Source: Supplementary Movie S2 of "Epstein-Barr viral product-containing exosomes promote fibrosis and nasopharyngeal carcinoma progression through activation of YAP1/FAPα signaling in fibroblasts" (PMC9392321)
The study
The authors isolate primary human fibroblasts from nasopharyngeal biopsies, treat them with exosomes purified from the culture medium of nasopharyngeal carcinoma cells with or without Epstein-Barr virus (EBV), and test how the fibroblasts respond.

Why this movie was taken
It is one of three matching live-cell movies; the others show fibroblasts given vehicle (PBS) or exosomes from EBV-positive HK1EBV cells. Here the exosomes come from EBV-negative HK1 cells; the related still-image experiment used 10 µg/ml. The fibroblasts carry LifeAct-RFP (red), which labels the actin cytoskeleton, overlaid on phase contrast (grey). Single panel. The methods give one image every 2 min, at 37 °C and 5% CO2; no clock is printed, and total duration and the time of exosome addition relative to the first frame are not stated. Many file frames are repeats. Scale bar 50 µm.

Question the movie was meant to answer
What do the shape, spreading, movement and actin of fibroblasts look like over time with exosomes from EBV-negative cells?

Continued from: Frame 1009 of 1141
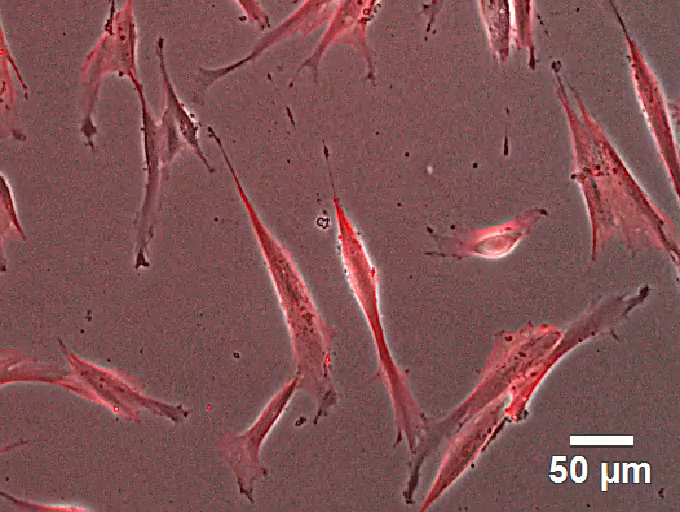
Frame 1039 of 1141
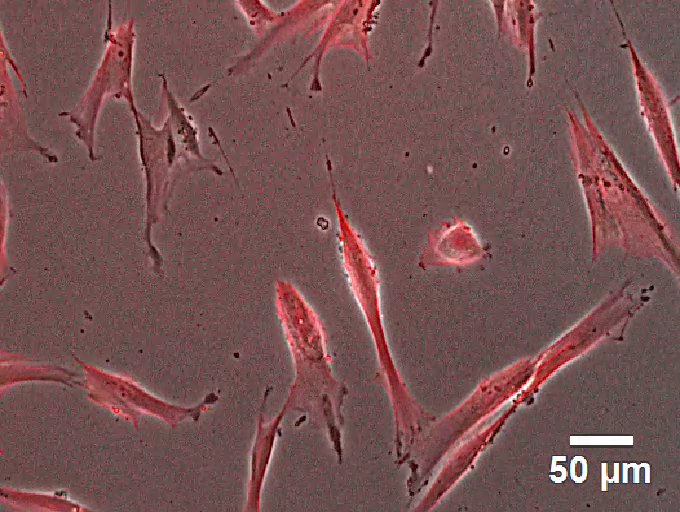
The fibroblasts turn stretched ends into released rears, and the broad cell shows the sequence most clearly. Its upper tail holds, then breaks suddenly, leaving a thin fibre and its particle-tipped anchor on the substrate. The rear keeps retracting and becomes blunt and LifeAct-edged while a pointed process advances at the opposite end, consistent with myosin contraction behind and actin assembly ahead.

The small neighbour resolves its two-ended state: the side facing the central spindle spreads, the other thins into a LifeAct-rich tail, and late on that tail snaps in, compacting the cell.

In the lower-right pair, the passing cell's bright rear slides up into the weak lamella, whose LifeAct signal rises. That lamella was therefore probably its own front, now filled by its body. The right-hand cell's ragged flank shrinks to a spike and smooths.

An upper-group process reaches the weakly labelled left cell, then withdraws, leaving a fragment. The particle-rich cell's older fragment has rounded into a ring, repeating the fate of the broad cell's shed tip.

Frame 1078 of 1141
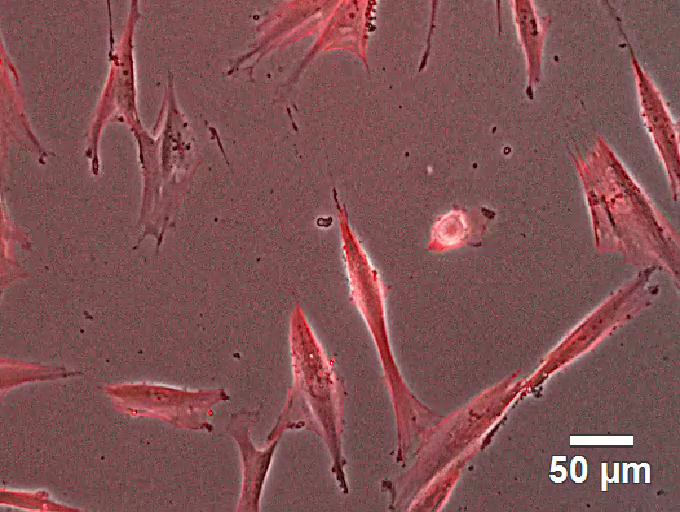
The fibroblasts keep trading fronts for rears, and the small neighbour again fails to commit. It flattens and extends a process toward the lower-right pair, then loses it quickly while a weak, particle-edged lamella forms on its upper side. It ends as a phase-bright ball with that lamella on one side and a shrinking, LifeAct-rich point opposite. Rear contraction by myosin would explain this shape. Early mitotic rounding is possible, but the remaining lamella argues against assuming it.

The broad cell behaves more steadily: its blunt rear tapers and moves forward as the body narrows, so polarity persists after its tail broke. The fibroblast touching it from below keeps that contact but fans out a second arm, becoming forked.

In the lower-right pair, the passing cell's front reaches the large cell, whose far edge has retracted and become blunt. The lower spindle's upper end draws back, leaving particles behind. At the left, the bright spindle breaks its rear contact and broadens its front, while the weakly labelled cell loses its side process and splays its lower point.

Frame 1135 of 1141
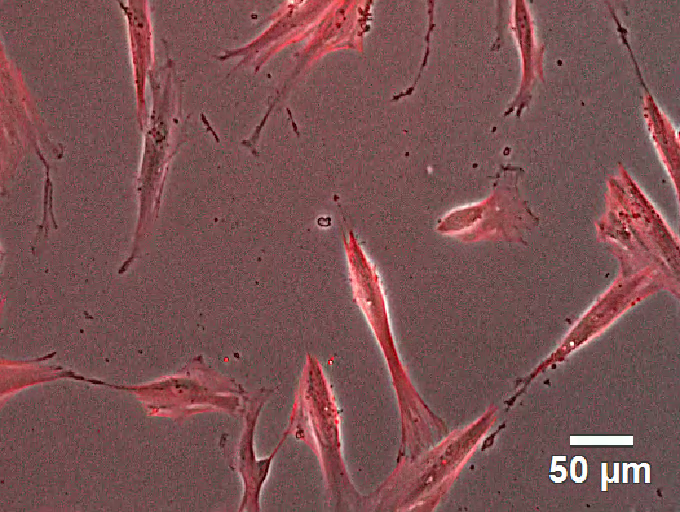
The small neighbour finally commits to a direction. It stays a phase-bright ball at first, then flattens quickly without dividing, which argues against mitotic rounding, and its particle-edged lamella widens into a fan with the thicker body behind. Renewed adhesion and Rac–Arp2/3-driven assembly at that edge would explain this, though commitment has been brief in this cell before.

In the lower-right pair, the passing cell's front spreads against the large cell while its rear stretches to a thread and parts from the lower spindle, leaving a particle-lined strand. By the end that rear is already regrowing a dark, branched point into the gap. The central spindle and broad cell keep drawing their rears forward. A LifeAct spot beside the broad cell stays behind, so it was not that cell's actin.

At the upper left, a forked cell loses a branch and aligns along the weakly labelled cell, which narrows and extends a long lower process. The bright spindle regains a thin rear link and, ahead, contacts the other forked fibroblast, the one below the broad cell. Without the PBS movie, none of this can be credited to HK1 exosomes.

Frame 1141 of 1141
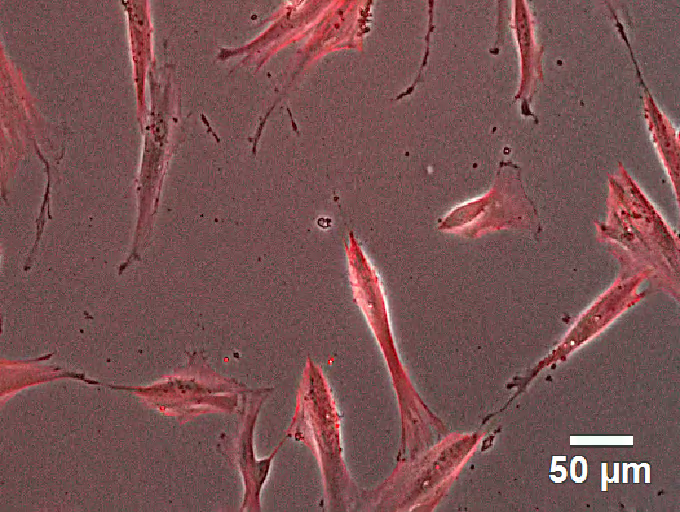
The passing cell in the lower-right pair extends again at the end it had just freed. The point already growing from its rear follows the particle-lined strand to the lower spindle's tip, with a small side branch, while a small gap opens within its front's contact with the large cell, which otherwise holds. The parting was therefore brief, and the old retraction path or its leftover matrix may guide the renewed process; a rear that keeps protruding shows the front has not fully won. The lower spindle's tip shortens and blunts as the process arrives, which could be contact-induced retraction or ongoing withdrawal.

The small neighbour keeps its polarity: its ragged fan smooths into a sheet stretched between two particle-lined corners, consistent with adhesions holding the points while tension straightens the edge between them. At the upper left, another cell lengthens a thin process onto bare substrate.

The movie ends with fibroblasts still exploring, with no settled pattern. It shows active actin remodelling and shifting contacts with HK1 exosomes, but any exosome effect requires the matching movies.

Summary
Fibroblasts migrate by extending actin-driven fronts, gripping the substrate and pulling their rears free, probably with myosin. Times are given as file frames because repeated images make the 2-min interval unreliable. Between frames 1 and 145, three of four compact discs spread and polarised, and the fourth became a teardrop by 220. Two cells then rounded, each for roughly 25 file frames, and split near 257 and 393. Both pairs respread, the second by 454, so proliferation accompanied migration.

Throughout, and most clearly from about 454, cells repeated one cycle: a process slowly stretched, an old attachment suddenly released, and the body shortened before a front spread. Polarity often reversed, as in the small cell (565–664) and the broad cell (664–757), which held its direction more steadily from about 1009. Contacts sometimes preceded withdrawal (799) but elsewhere allowed overlap, passage along a neighbour or head-on passing (664, 797–869, 949). At 1141 cells were still exploring, without a settled arrangement.

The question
The movie answers partly. It clearly shows what fibroblasts look like with HK1 exosomes: they change from discs and spread cells into spindles, wedges and forked forms (1, 406, 730, 949, 1141), and they migrate actively with unstable polarity (508–757, 949–1135). LifeAct is mostly diffuse, brightening in compacted bodies, where thickness contributes, and briefly at retracting edges (615, 730–757, 799). Some streaks suggest bundles, but I saw no clear, lasting population-wide gain in stress fibres; focus sharpens near 445, so fine actin detail cannot be compared directly across that point. The PBS movie also shows discs becoming spindles, and long, particle-lined processes, so these features do not require HK1 exosomes. Whether exosomes change their speed or frequency cannot be judged without known addition times and cell tracking across replicate fields.

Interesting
First, LifeAct concentrated at newly freed or retracting edges (615, 730–757, 799, 949), then dispersed in at least one cell. Local actomyosin contraction is plausible, and I am moderately sure, though folded membrane could contribute. In rat fibroblasts, RhoA stays active as edges retract after PDGF-induced protrusion [PMC4766498]. Imaging myosin light chain with a cytosolic reference, with and without blebbistatin, would test this.

Second, processes reappeared along paths left by retracted tails (406–454, 847, 1141). Retraction fibres or deposited matrix may guide regrowth, as fibres guide daughter cells respreading after mitosis [PMC7614879]; my confidence is low to moderate, because a hidden thin process could persist. Membrane and fibronectin labelling, with laser cutting of the strands, would help.

Third, a cell gathered a particle chain off the substrate (541–553), and particles often lined tips and tails. I am fairly sure of collection in that cell, but not of uptake or identity. Similar particles line processes in the PBS movie, so they need not come from exosomes, and each is too large to be a single one. Labelled exosomes and electron microscopy would help identify them.

Fourth, the broad cell's overstretched process pinched off its tip (745–757), which kept changing shape, condensed into a ring near 815 and vanished under its parent's returning front near 865. I am fairly sure of the shedding; motility without a nucleus is probable, and a membrane and nuclear label would test it.

